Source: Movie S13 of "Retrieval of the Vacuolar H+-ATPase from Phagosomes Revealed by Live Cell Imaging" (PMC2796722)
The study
The authors feed yeast to living Dictyostelium amoebae, which are professional phagocytes, and follow the phagosomes through the endocytic pathway. They are interested in how the proton pump V-ATPase, which acidifies these compartments, is trafficked.

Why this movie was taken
It follows a yeast-containing phagosome late in the pathway, about 4 h after cells were mixed with yeast. The cell expresses GFP-2FYVE (green), which binds PI(3)P, a lipid marking early endosomes, and mRFP-LimEΔ (red), a probe for filamentous actin. The living yeast are surface-labelled with FITC, also green, which is dim at acidic pH and bright near neutral pH; GFP and FITC share the green channel. The V-ATPase itself is not labelled. Cells are in buffer under a thin agarose layer. Single-panel confocal time-lapse on a spinning-disk type Perkin-Elmer Ultra View, 100x objective. Images on this system were taken every 0.5 or 1 s; the interval for this movie is not stated, and no clock or scale bar is visible.

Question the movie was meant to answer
In a cell holding a FITC-yeast phagosome, do yeast brightness, actin and PI(3)P labelling change, and if so where and when?

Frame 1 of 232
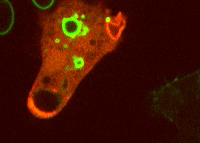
Dictyostelium amoebae engulf yeast by actin-driven phagocytosis. PI(3)P appears on the new compartment for a limited early period, while the V-ATPase pumps in protons. In other work on this amoeba, late compartments lose the pump, return toward neutral pH, gain an actin coat and are exocytosed. The pump is unlabelled here, so FITC on the yeast wall must report lumenal pH, while LimEΔ reports F-actin and 2FYVE reports PI(3)P.

The cell is polarised. F-actin outlines a ruffle or cup at the presumed front and thickens the cortex at the narrow rear. Two vacuoles deeper in the cytoplasm carry strong PI(3)P rings, with small PI(3)P-positive vesicles clustered against the larger one, so early endosomes, perhaps macropinosomes, are active alongside older compartments.

The large round body at the rear is about yeast-sized and is probably the late phagosome. Its rim is barely fluorescent, whereas free yeast outside show clear FITC walls near neutral pH, which suggests an acidic lumen and no detectable PI(3)P. A contractile vacuole could look similar. The actin crescent behind it follows the cell's rear cortex and does not encircle the body, so I would not yet call it a phagosome coat.

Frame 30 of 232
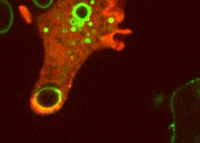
The rear body is now identifiable as a yeast phagosome, because its FITC wall switches from nearly dark to a complete bright ring between frames 26 and 30. That argues against a contractile vacuole. The FITC has met near-neutral pH within about five frames, after a long, steady acidic phase; the frame interval is not stated, so this cannot be put in seconds. Normally this amoeba strips the V-ATPase and neutralises a phagosome before exocytosis (PMC5900056). A sudden jump from acid, in a compartment pressed against the rear plasma membrane, therefore suggests that a fusion pore has opened prematurely to the buffer. No opening is visible and the yeast remains enclosed by the cell. Newly recruited 2FYVE could add to the shared signal, but is less likely this late.

The bright wall also shows that the phagosome is roomier than the yeast: from frames 27-28 a dark, crescent-shaped space lies between the wall and the cytoplasm on the cell-body side. F-actin remains heaviest behind the yeast.

Meanwhile the front keeps remodelling actin into a forked cup, and the smaller PI(3)P vacuole has moved up to the larger one, where it is no longer clearly separate; fusion is possible but not resolved.

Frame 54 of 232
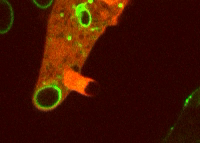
The phagosome appears to shed its spare membrane as a vacuole, which actin then drives away. F-actin patches assemble from frames 31-32 along the far side of the dark space that faces the cell body. By 34-38 F-actin surrounds the whole yeast and the space has nearly closed. A dark vacuole becomes distinct on the cell-body side of this actin at 38-39, although the pinching itself is not resolved. It gains a thick actin tail, moves to the flank, and by frame 54 bulges from the cell there. A faint rim closes its outer side, so it is more likely an internal vacuole pushed against the plasma membrane than an open macropinocytic cup.

In a companion recording with tagged V-ATPase, the pump-bearing remainder of an acidic phagosome separates in the same way just after FITC brightens, then gains an actin tail. This vacuole therefore probably retrieves V-ATPase, although the pump is unlabelled here. No PI(3)P is evident on it yet.

The yeast's FITC stays bright, so its surroundings remain near neutral, consistent with an open pore. F-actin around it has thinned, yet the yeast has not left. The forked cup at the front has collapsed.

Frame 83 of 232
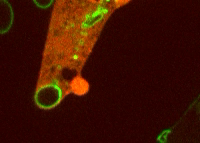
The actin-driven vacuole turns back into the cell. At frame 54 the actin lay on its cell-body side; by frames 64-69 actin surrounds it as the protrusion shortens, and by 75-79 the actin is thickest on its outer side while the vacuole slides inward. By frame 83 the vacuole lies beside the yeast phagosome, with a rounded knob packed with F-actin abutting its outer side. Polymerisation on the outer face, probably with cortical contraction, would push it inward; the tail has in effect switched sides and reversed the direction of travel.

A macropinocytic cup closing around frames 59-64 would look similar, but the vacuole already had a faint closed rim before then, and it can be followed back to the actin shell around the phagosome. Retrieved phagosome membrane remains the better reading. It has no clear PI(3)P ring, though small PI(3)P vesicles lie nearby.

The large PI(3)P endosome stretches and tubulates, suggesting active membrane sorting. The yeast remains bright and enclosed, so its near-neutral surroundings persist without expulsion.

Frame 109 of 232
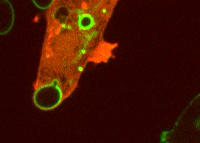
An actin comet tail is driving the dark vacuole through the cell. The F-actin knob follows the vacuole inward by frames 85-87. It then stays on the vacuole's trailing side as the vacuole crosses the cytoplasm and runs forward along the opposite cortex. By frame 109 the tail has thinned and broken up, probably because filaments are disassembling faster than they form.

The vacuole now has a faint, partial PI(3)P rim, first visible around frames 104-107, with PI(3)P vesicles close by. The retrieved phagosome membrane is probably re-entering the pathway as an early endosome. New macropinosomes also exchange actin for PI(3)P in this amoeba, so that order alone does not reveal the vacuole's origin; its path back to the phagosome is the better evidence.

The tubular PI(3)P endosome gives way to a compact, intensely labelled round vacuole trailing a beaded strand. Fusion or collapse of the tubule into it is likely. A new spiky F-actin protrusion grows from the flank after frame 100.

The yeast stays bright and enclosed. The small ring on its cell-body face could be a bud or a PI(3)P vesicle.

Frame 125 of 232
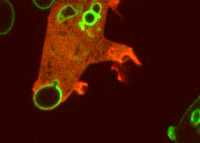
The dark vacuole has become a PI(3)P-positive endosome. The lipid first spreads over the face free of actin: most of the rim is faintly labelled by about frame 113, while an actin patch still indents the trailing side until about 117. The rim is then clearly labelled by 120-122, as the vacuole deforms, and continuous by 125. Actin and PI(3)P thus occupy opposite sides for a time before PI(3)P takes over. For a vacuole traced back to the phagosome, this suggests rapid recycling of its membrane into the early endocytic pathway. A second vacuole, faint-rimmed at frame 117, also gains PI(3)P and now lies against the intensely labelled endosome. Small PI(3)P vesicles gather around that endosome, probably for homotypic fusion, although no merger is resolved.

The flank protrusion forks by frame 112, and its arms close up by 117, leaving a tiny lumen surrounded by F-actin, probably a small macropinosome. A fresh cup opens at its tip, and a smaller one forms beside the yeast.

The yeast stays bright, with only thin F-actin along its outer edge and no evident PI(3)P coat. Its small attached ring holds its place while nearby vesicles move, which favours a bud.

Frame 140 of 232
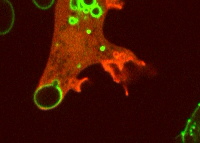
The new PI(3)P endosome is being remodelled into smaller compartments. Its slack outline flattens by frame 127, then it and a neighbouring membrane curl into crescents by 130, suggesting fluid loss that leaves excess membrane. Compact, strongly PI(3)P-labelled rings replace the crescents by 135-137. Tubulation and fission probably account for this, though individual scissions are not resolved and several vesicles may come from elsewhere. Small PI(3)P vesicles also appear across the cytoplasm, two of them intense by frame 140, perhaps moving along microtubules.

The small cup beside the yeast closes around a tiny lumen by frames 127-130. Its actin then sends out new spikes, while the flank cup keeps extending ruffles.

The cell body and its endosomes advance while the yeast stays put, so the rear narrows around it and the actin patch at its side fades. The yeast's FITC remains bright, with thin F-actin along its outer edge and no clear release. Its small ring remains fixed, further supporting a bud.

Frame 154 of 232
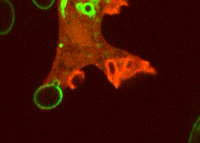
The cell is now pulling away from the yeast, the first sign that release is progressing. The yeast stays put while the rear cytoplasm withdraws from its sides, leaving contact mainly on the cell-body face around the probable bud. The F-actin along its outer edge fades to a trace, so little cell cortex remains there, although a thin membrane sleeve could persist unseen. FITC brightness barely changes as the yeast is exposed, which supports my earlier view that its surroundings had already reached near-neutral pH.

Meanwhile the flank cup folds in on itself. Its two actin arms enclose an elongated lumen and meet at their tips by frame 154, while a second, rounder lumen shrinks from frame 145, so two macropinosomes are probably forming. Sealing cannot be judged in one plane. The small cup beside the yeast curls into a nearly closed hook.

Two PI(3)P endosomes come into contact by frame 152; at 154 one clear ring remains beside a bright mass, suggesting fusion or collapse.

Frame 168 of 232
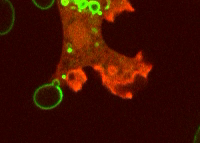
The cell has almost let go of the yeast. The rear withdraws to a narrow strand that meets it mainly at the probable bud, and the last trace of F-actin along the yeast's outer edge is gone. FITC brightness does not change, so exposure brings no further pH shift.

At the flank, the elongated lumen shrinks steadily to a dot by frames 161-163, leaving a solid F-actin disc by 166-168, while the second lumen fades. Neither becomes a visible PI(3)P-positive vacuole, which weakens my prediction of two macropinosomes; the folds may have been squeezed shut by actin, or closed outside this plane. F-actin meanwhile builds a new cup: a separate arc appears beyond the tip around frames 159-161, then joins it as a curved lip.

The hook beside the yeast closes between frames 166 and 168 around a small lumen. Bright PI(3)P vesicles come close to both cups, probably as endosomal traffic, but no fusion is seen, and the actin-ringed lumen itself still lacks PI(3)P.

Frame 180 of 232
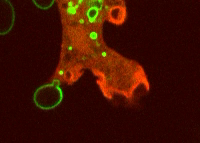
The amoeba is taking up fluid again while the yeast stays tethered. On the flank nearest the cell body, a forked F-actin protrusion curls its arms together from about frame 174. They form a C by 176 and a complete ring around a round lumen by 180, probably a macropinosome about to seal or just sealed. It has no PI(3)P yet, as expected if PI(3)P follows actin loss.

The larger flank protrusion loses its far lip and its F-actin disc by about frame 174. No PI(3)P vacuole appears where the disc was, further favouring a collapsed fold. New actin spikes leave shallow cups at its tip.

PI(3)P vesicles leave the endosome cluster and travel along the cell's concave side, one continuing toward this protrusion, probably on microtubules. A slack, angular PI(3)P vacuole appears in the cluster around 176-178.

Beside the yeast, the actin around the small lumen thins as that lobe shrinks back, still without PI(3)P. The yeast's brightness and its contact at the bud do not change.

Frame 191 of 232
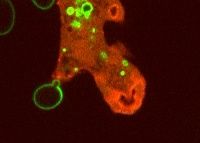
The flank protrusion closes a large cup, probably taking up buffer by macropinocytosis. The two shallow hollows I described at its tip were parts of one cup: a faint sheet beyond them advances, and by frame 184 F-actin surrounds a V-shaped lumen folded around a central ridge. The lumen then shrinks, mainly after frame 187, as its walls thicken with F-actin. Cortical squeezing or fluid escaping through an unsealed gap could explain this, as could the fold leaving the plane, so sealing is unproven. PI(3)P vesicles enter the protrusion, but the lumen has no PI(3)P.

The lumen nearer the cell body also narrows, still actin-ringed and PI(3)P-free. Two PI(3)P vesicles touch at frame 182 and give way to one ring by 184, possibly by fusion.

Beside the yeast, the lumen formed by the closing hook survives as the lobe shrinks back. It narrows to a slit around frames 183-189, loses much of its actin, and by 191 is a dark, nearly bare vacuole slightly deeper in the lobe, as a sealed macropinosome would be. Small F-actin spots remain where the cell meets the bud, and the yeast remains equally bright.

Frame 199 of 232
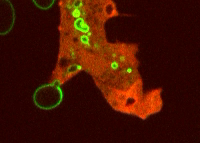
The macropinosome in the lobe tethered to the yeast becomes PI(3)P-positive. It is the lumen enclosed earlier by the actin hook, and has now lost most of its coat. It is dark and almost unlabelled at frame 191, with a bright PI(3)P vesicle nearby, and a faint rim shows from about 193. The vesicle sits against one end by 196-198, and a continuous rim is visible by 199. Docking or fusion may deliver PI(3)P, or the lipid may be made in place; no merger is resolved. A darker neighbour remains unlabelled.

At the flank tip, the V-shaped lumen loses its narrow arm by 195-196, then holds its size as a compact, PI(3)P-free cavity, so it is not simply being squeezed shut. A new F-actin-rich pseudopod appears beside it at 194 and broadens rapidly. The other actin-ringed lumen loses some actin, while a thin filopodium extends from its lobe.

The endosome cluster moves rapidly toward the protrusions, its largest member becoming bilobed by contact or folding. The yeast stays bright and tethered at the bud as the lobe narrows.

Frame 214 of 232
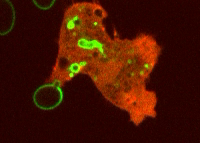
The amoeba is repolarising: its former front withdraws as a smooth, rounded end, while the flank protrusions now lead. A rounded, actin-poor bulge pops out of the flank by frame 209, probably a pressure-driven bleb, as is common under agarose. By 214 a broad F-actin-rich pseudopod has absorbed it.

In the lobe tethered to the yeast, the new PI(3)P vacuole shrinks into a bright ring and extends a tubule at 204-209. Beaded vesicles replace the tubule by 214, suggesting fluid loss and membrane sorting by tubulation and fission. Its dark neighbour stays unlabelled. The larger endosomes fold and collapse into a tubular PI(3)P mass, possibly with fusion.

The flank-tip lumen, which I thought was stable, shrinks after frame 201 to a dot ringed with F-actin and never gains PI(3)P, so it is probably another squeezed fold. The withdrawing end carries its actin-rimmed lumen along, also without PI(3)P. The yeast remains bright and tethered.

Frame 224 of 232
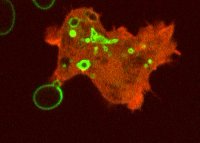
The amoeba commits further to its new direction. The leading pseudopod spreads into a spiky F-actin sheet with thin filopodia, while the older forked protrusion loses its arms and withdraws to a rounded stub, its tiny lumen vanishing without a PI(3)P successor. Polarity is not yet exclusive: an F-actin-rich lobe erupts from the former front's opposite flank after frame 221, perhaps a ruffle or cup, though a bleb is possible.

The dark vacuole beside the bright endosome at the former front gains a faint PI(3)P rim by frame 217 and a clear one by 222-224, probably through conversion or delivery from its neighbour. The tubular endosome stretches toward the withdrawing end, then reorients toward the new front by 224, as microtubule motors could do. Paired PI(3)P vesicles touch and separate again, so contact does not guarantee fusion.

The dark vacuole near the yeast remains unlabelled despite a PI(3)P vesicle against it. The yeast stays equally bright and tethered.

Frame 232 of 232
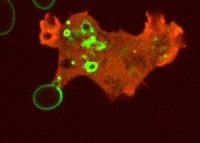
The former front runs through macropinosome maturation once more. Its lumen, actin-rimmed at frame 224, loses that coat by about 227, moves inward nearly bare, then gains a PI(3)P rim at 231-232 amid PI(3)P vesicles. Conversion in place or vesicle delivery could supply the lipid. Its neighbour, which gained PI(3)P earlier, flattens and collapses by 227; compact rings lie nearby afterwards, probably its remodelled products.

The lobe on the opposite flank is a cup, not a bleb: F-actin outlines an open hollow by 227-229, then surrounds a round lumen by 231 while a second cup opens beside it. The tubular endosome shortens into clumps, and PI(3)P vesicles approach a newly thickened F-actin arc at the leading edge.

A PI(3)P vesicle repeatedly appears in the neck beside the probable bud, but the yeast stays bright and tethered. The movie therefore ends with exocytosis started, as I infer from the sudden FITC jump, but detachment incomplete; V-ATPase retrieval remains untested here.

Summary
Dictyostelium takes in yeast and fluid by actin-driven engulfment, processes the compartments through PI(3)P-positive and acidic stages, and exocytoses the remnants. Here the late yeast phagosome sits at the cell rear, with its FITC nearly dark until about frame 26 and bright all round by 30. I infer that a fusion pore opens to the buffer while the phagosome is still acidic, so exocytosis starts prematurely. F-actin builds from frames 31-32 on the cell-body side and surrounds the yeast by 34-38, and a dark vacuole emerges beside it at 38-39. An actin tail drives this vacuole to the flank by 54, then back inside and forward by 109. It is probably retrieved phagosome membrane, and it gains PI(3)P between about 104 and 125.

The cell withdraws from the yeast from about frame 140, leaving it tethered mainly at a probable bud from 168 to 232. Meanwhile actin cups repeatedly form at the flank and elsewhere; some collapse, others mature, while PI(3)P endosomes tubulate and regroup. From frame 199 the cell repolarises toward the flank, so exocytosis appears to begin but detachment does not finish.

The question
The movie answers partly. Yeast brightness clearly changes: FITC rises abruptly around the whole yeast at the cell rear between frames 26 and 30, then stays high to 232 with only slight fading, as in free yeast, which fits a lasting near-neutral pH. F-actin changes too: a rear crescent is present from frame 1, a complete shell forms only after neutralisation, by 34-38, thins by 54, and the last trace leaves the outer edge by 168. The phagosome shows no PI(3)P rim while dim; afterwards the shared channel could hide a weak one. PI(3)P instead marks other endosomes and the vacuole that separates (104-125). The pore and the V-ATPase itself cannot be seen.

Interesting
The yeast's surroundings neutralise more than 200 frames before the movie ends with it still attached. Pore opening and detachment may be separate steps, with the bud or residual membrane acting as a tether. The delay is clear and the cause a guess. Volume imaging with a plasma-membrane marker, an impermeant dye to test pore opening, and unbudded yeast would test it.

The dark vacuole appears beside the phagosome soon after neutralisation, moves on an actin tail, then becomes PI(3)P-positive. In a companion recording with tagged V-ATPase, a pump-bearing vacuole separates and moves in the same way, so I favour retrieved phagosome membrane rather than a macropinosome, with fairly high confidence. This would return the pump quickly to the early endocytic pathway. Tagged V-ATPase imaged together with a PI(3)P probe in another channel would test it.

Two lumens enclosed by actin cups lose their coat and then gain PI(3)P, one beside the yeast (closed by 168, labelled by 199) and one at the former front (closed by 180, labelled by 231-232), while several others vanish without it. Sealing may decide which cups mature; the order is fairly secure, the reason uncertain. Fluid-dye retention in fast z-stacks would test sealing, and PI3-kinase inhibition whether PI(3)P matters for later maturation.

